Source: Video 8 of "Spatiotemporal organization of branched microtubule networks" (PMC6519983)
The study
The authors use Xenopus laevis egg extract (cell-free cytoplasm) to study branching microtubule nucleation, in which new microtubules form from the sides of existing ones. They combine imaging, protein depletion or addition, and simulations to ask how the branching factors TPX2, augmin and γ-TuRC shape the network.

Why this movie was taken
To watch TPX2 while networks form. The extract's own TPX2 was removed with antibody and replaced with 20–30 nM recombinant GFP-TPX2. RanQ69L (10 µM) was added to induce branching, and vanadate to block motor-driven movement. TIRF microscopy on passivated coverslips. Red: fluorescent tubulin (Cy5 according to the caption), microtubules. Green (pseudo-colour): EB1-mCherry, growing plus-ends. Cyan: GFP-TPX2. Three panels of the same field, left to right: merged; microtubules and EB1; TPX2. Printed clock 240 to 715 s, with 0 s the start of the reaction; images about 5 s apart. Scale bar 10 µm.

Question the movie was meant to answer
Where and when, if at all, does TPX2 signal appear relative to the microtubules and their growing ends as a network develops?

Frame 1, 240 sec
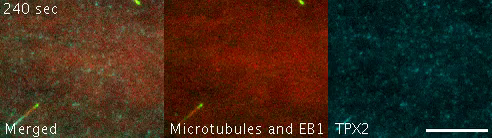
This is metaphase-type frog egg cytoplasm without the cell, reduced to the machinery that makes microtubules from microtubules. From other work, RanGTP, mimicked here by RanQ69L, frees TPX2 from importins. TPX2 and augmin then bring γ-TuRC to the side of an existing microtubule, where it nucleates a daughter at a shallow angle and with the same polarity. Each daughter can become a template, so one mother can seed a whole fan, as happens in spindle assembly. EB1 binds the growing plus-end and so reports both growth and direction. Because vanadate blocks dynein and other motors, the network should spread by growth and nucleation rather than by sliding. GFP-TPX2 stands in for the depleted protein, so the movie can ask whether TPX2 loads before branches appear, and on old lattice or new tips.

At 240 s the system is still almost template-free. One microtubule, with about 5 µm in view, carries a single EB1 spot at its tip and no visible branches; a second EB1-marked end sits at the field's edge. Faint TPX2 may already lie on the older lattice of the first, behind its tip. Elsewhere TPX2 forms scattered specks without filaments, probably protein, or small clusters, in solution or stuck to the glass.

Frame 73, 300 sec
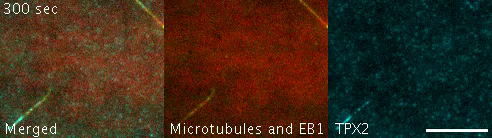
Both microtubules are still elongating as single templates, and TPX2 is building up on the lattice of the older-looking one before any branch can be resolved. The EB1-tipped end at the field's edge advances about 4.5 µm in the first 40 s (6–7 µm/min) and has grown out of view by about 290 s. The other gains only about 3 µm over the minute, nearly stalling for the first 20 s. Its tip bends slightly by 300 s.

On this slower microtubule, TPX2 strengthens from a short patch into a broken line, brightest on the older lattice and fading out 2–3 µm behind the tip. That supports the earlier tentative reading and argues against tip tracking. TPX2 probably binds slowly from a scarce 20–30 nM pool, so lattice that has existed longer collects more. The faster microtubule, whose visible lattice is newer, shows at most faint TPX2 by 300 s. Weak EB1 along the slower lattice could hint at daughters hidden in parallel, but no separate end confirms this.

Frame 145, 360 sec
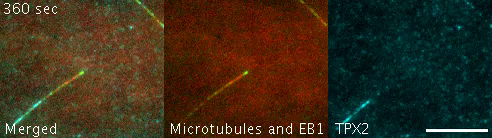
The older-looking microtubule has switched to sustained fast growth, while TPX2 keeps loading onto lattice well behind the tip. After the bent tip straightens by 310 s, the EB1-marked end advances about 7 µm by 360 s: roughly 6 µm/min until 340 s, then 11 µm/min. The longer EB1 comet at 350 s fits this faster growth, since comets mark recently added tubulin.

TPX2 brightens into a stronger, beaded line whose solid part ends little farther than at 300 s, so the stretch behind the tip without clear TPX2 widens from 2–3 to about 6–8 µm. This strengthens the case against tip tracking. The nearly steady edge still fits delayed loading, because the tip had lingered just beyond it until about 310 s and little new lattice had aged. Around 355 s a first faint punctum appears about 2 µm ahead of the line, where the tip had been some 40 s earlier. The beads could be small TPX2 clusters: on stabilised microtubules in vitro, TPX2 first coats the lattice and then beads up into condensates (PMC6959270).

The other microtubule shows only faint TPX2 specks by 350–360 s. Neither has a resolvable branch, so TPX2 accumulation still precedes visible branching.

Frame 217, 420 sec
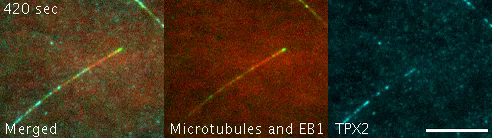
The main microtubule keeps growing as a single template, and TPX2 is now spreading in separate patches onto newer lattice behind it. Its tip gains about 7 µm: slowly until 370 s, at roughly 9–11 µm/min from 380 to 410 s, then slowly again. The EB1 comet lengthens during the fast stretch and shortens as growth slows.

TPX2 appears first as puncta just ahead of its old edge, then from about 400 s as a short streak, extending its reach by about 9 µm yet ending some 6 µm behind the tip. The puncta and streak light up about 40–50 s after the tip passed, which supports a loading delay. Between them, however, TPX2 skips a stretch of 1–2 µm that is older than the streak. Age therefore permits loading but does not fix where it happens; chance seeding from a scarce pool, or clustering around TPX2 already bound, could explain the patches.

TPX2 also strengthens on the other microtubule, again in patches. An EB1 spot there at 410–425 s hardly moves, and weaker EB1 signals along the main lattice also stay put, so none of these behaves like the growing end of a hidden daughter. No branch is resolved.

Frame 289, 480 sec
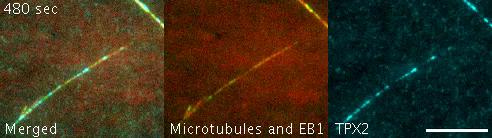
Branching has now become visible on the main microtubule, on its oldest, TPX2-rich lattice, far behind its tip. A bright EB1 spot appears there by 440 s and travels along the mother toward her plus-end at about 6–7 µm/min, then loses its EB1 around 475 s. A second follows by 470 s, and by 480 s short filaments splay at a shallow angle. These are probably daughters sharing the mother's polarity. TPX2 had been visible on this lattice since about 300 s or earlier, so binding precedes resolvable branching by minutes, perhaps because augmin and γ-TuRC must still be recruited or activated.

The mother's tip loses most of its EB1 from 440 to 460 s, retracts slightly, then resumes, gaining only about 2 µm. TPX2 meanwhile advances nearly 4 µm and thickens behind it, as time-dependent loading predicts, though the stretch it skipped earlier stays almost bare.

On the other microtubule, EB1 spots run toward the field's edge from 430 s at 9–10 µm/min and tubulin signal increases behind them. These moving ends are the first good evidence of parallel daughters there, though their origins lie out of view.

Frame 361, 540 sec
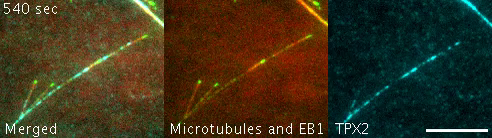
Branching has moved from first sprouts to a small fan, with every clear daughter arising on TPX2-rich lattice. Two daughters now diverge from the mother's oldest region and point toward her plus-end. The steeper one grows at about 8–9 µm/min from 500 to 520 s and then nearly stalls; the shallower one gains about 3.5 µm after 510 s.

By 510 s a new EB1 spot appears midway along the mother, at her brightest TPX2 patch. It advances about 2.5 µm, leaving stronger tubulin signal behind, probably a daughter growing alongside the mother. This is the best local evidence so far that dense TPX2 marks nucleation sites.

The mother's tip barely grows until about 520 s, so TPX2 nearly catches up; the tip then regains EB1 and pulls ahead again, as delayed loading predicts. Faint TPX2 reaches the steeper daughter's older part by 530–540 s, perhaps priming it as a template.

The other microtubule is now a thick, TPX2-coated bundle, and by 540 s an EB1 spot beside it suggests a diverging branch.

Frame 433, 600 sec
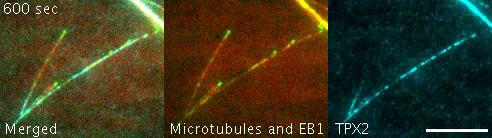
The fan is now growing through the turnover of individual daughters, with TPX2 still trailing the mother's and steeper daughter's ends. The steeper daughter escapes its stall and lengthens about 9 µm, peaking near 12 µm/min around 560–570 s, when its EB1 comet lengthens. The shallower one has lost steady EB1 by 560 s. At 565 s a bright EB1 spot appears nearer its base, beside a TPX2 punctum on the mother, and grows at about 7 µm/min. The first filament's outer part remains visible ahead of this spot until about 575 s and then goes, so the spot is probably a second daughter taking over rather than the first one rescued.

The midway daughter fades at its tip around 550–560 s, but moving EB1 is seen again near that place at 570–575 s and creeps about 2 µm by 600 s, so it probably paused rather than ended. EB1 also lingers just ahead of the dense midway TPX2 patch. A new EB1 spot appears by 565 s farther along the mother, on lattice that had carried TPX2 since about 515–525 s, and moves slowly toward her plus-end.

The mother's tip reaches the neighbouring bundle by about 575 s. TPX2 on her now ends where her tip stood at 540 s, and on the steeper daughter it stays near the base, both supporting delayed loading. The TPX2-rich bundle thickens, with fainter filaments diverging beside it.

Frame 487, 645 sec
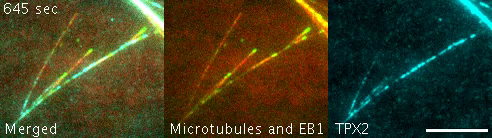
The network is now branching along much of the mother's length, and the new EB1-marked ends on her start on lattice that already carries TPX2. Near her far end, the EB1 spot that had crept along since about 565 s starts moving faster after 620 s. It shows as at least two spots by 635 s and as two diverging ends by 645 s, so a daughter has split off at a shallow angle. EB1 that had lingered at the front of the dense midway TPX2 patch brightens at 610–615 s, then an end leaves and advances about 4 µm. This is the second departure from that patch, so it can probably nucleate repeatedly.

The shallower daughter grows about 8 µm, at roughly 9–12 µm/min. A second EB1 spot follows it from 615 s, perhaps a granddaughter, though it could come from the mother. The steeper daughter adds about 4 µm and has lost EB1 at 645 s.

TPX2 spreads sparsely about 5 µm up the steeper daughter, ending 9–10 µm behind her tip, and coats the shallower one's base. On the mother its far edge has not moved, although her filament still runs on to the bundle. That end lattice is now over 90 s old, so she has not simply shortened: loading varies from place to place.

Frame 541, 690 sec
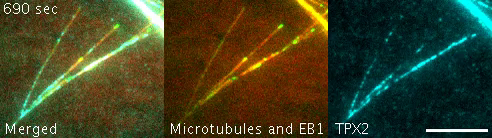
The fan is now thickening through repeated rounds of nucleation, and TPX2 keeps spreading onto the daughters. EB1 spots start at 650 and again at 665 s from the same place on the mother, a TPX2 punctum just behind her dense midway patch, and run toward her plus-end at 7–9 µm/min, so they are probably successive parallel daughters. Other ends set out from the crowded base around 655 s, where tubulin and EB1 also increase. An EB1 spot that nears the midway patch at 690 s probably belongs to these and was not born there.

The shallower daughter grows about 6 µm, slowly until 665 s and then at roughly 10 µm/min. TPX2 has just appeared on it where its tip stood at 645 s, strong support for a delay of about 45 s, yet it skips some older lattice nearer the base. The EB1 spot following it dims, brightens again by 670–675 s and advances 3–4 µm, consistent with a second growing microtubule.

The steeper daughter gains only about 1 µm without a clear EB1 comet, while sparse TPX2 puncta reach about 5 µm farther along it, with a faint one within 2 µm of its tip. TPX2's far edge on the mother stays fixed although microtubules continue past it, so age alone does not set loading there.

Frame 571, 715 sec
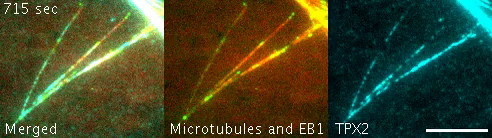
The network keeps multiplying along mother and daughters in the same direction, with TPX2 maturing behind the growing ends. EB1 spots on the mother run toward her plus-end at about 10 µm/min, including one near her far end. The spot that comes up just behind the dense midway patch at 705–715 s crosses TPX2-poor lattice and probably arrived from the branched base, so it is not evidence of a new birth at the patch.

The shallower daughter slows to about 6 µm/min and its comet shrinks. The EB1 spot following it advances nearly 4 µm, with stronger tubulin signal behind than ahead, so it is probably a parallel microtubule. TPX2 fills in up to near that spot, about 7–8 µm behind the leading tip, where the tip stood roughly a minute ago.

On the almost stalled steeper daughter TPX2 fills in toward the punctum that already lay about 2 µm from her tip, as delayed loading predicts. EB1 at the mother's oldest end may mark a new branch, but appears only at 715 s. TPX2's edge on the mother still barely moves, which age alone leaves unexplained. Overall, TPX2 loads older lattice in patches before visible branching and does not track tips.

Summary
In this extract, existing microtubules serve as templates for new ones. From other work, RanQ69L frees TPX2, which with augmin and γ-TuRC nucleates shallow-angled daughters of the same polarity. At 240 s the field held two EB1-tipped microtubules without visible branches. The main one grew in bursts and pauses, up to about 11 µm/min. By 300 s TPX2 was building up on its older lattice, and by 420 s it was spreading in patches onto newer lattice, skipping some stretches. A new EB1 spot appeared on the old, TPX2-rich lattice by 440 s, and shallow branches were resolved by 480 s. Two daughters formed a fan by 540 s; the shallower one was probably replaced by a second from about 565 s. More EB1 spots appeared along the mother from 510 s, and another branch diverged near her far end by 645 s. TPX2 reached the steeper daughter by 530–540 s and was clear on both by 690 s. The neighbouring microtubule became a thick, TPX2-rich bundle. At 715 s the network was still multiplying, mostly in one direction.

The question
TPX2 appears along older lattice, not at growing ends, and before resolvable branches. The movie shows the order clearly: TPX2 lies on unbranched lattice at 300–420 s, and branches follow from 440–480 s. At 360 s some 6–8 µm behind the EB1-marked tip lacks clear TPX2, and new daughters show a similar lag at 540, 645 and 715 s. TPX2 first lights up at scattered spots about 40–60 s after the tip has passed; lattice between them often takes two minutes or more. The movie answers only partly whether TPX2 sets branch sites: EB1 spots that can be traced to a start on the mother begin on or beside TPX2-rich lattice, but hidden parallel daughters could blur both order and origin. It cannot show that TPX2 causes branching, nor when augmin and γ-TuRC arrive. The study's solution-exchange movie supports the order: microtubules given TPX2 first and augmin second branch, while those given the reverse show no comparable fan.

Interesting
1. The mother's dense midway TPX2 patch sends out EB1-marked ends at about 510 and 615 s, and a TPX2 punctum just behind it does so at 650 and 665 s. These may be reusable nucleation sites, though overlapping microtubules would also raise TPX2 signal. Confidence is moderate. Imaging labelled γ-TuRC or augmin with single-microtubule resolution, and mapping spot origins against TPX2 density, would test this.

2. TPX2 loading is patchy in a way age does not explain. A stretch of 1–2 µm on the mother stays nearly bare from about 345 s to at least 580 s while both flanks brighten, and TPX2's far edge stays put after about 600 s although her filament still reaches the bundle. TPX2 beads into condensates on microtubules in vitro (PMC6959270), so early clusters might draw in TPX2 from neighbouring lattice; the bundle might deplete it locally, or the lattice might differ there. Confidence is moderate for the pattern, low for the cause. FRAP, a TPX2 dose series and mutants that bind but condense poorly could separate these.

3. The steeper daughter persists with little growth after about 645 s while TPX2 fills in toward its tip, whereas the first shallower daughter lost its TPX2-poor outer part by about 580 s. TPX2 might stabilise paused microtubules, as it does against depolymerisation in vitro (PMC6959270), or the pause may simply give it time to bind. Confidence is low. Comparing shrinkage and rescue on TPX2-rich and TPX2-poor lattice, with TPX2 mutants that bind but do not branch, would help.

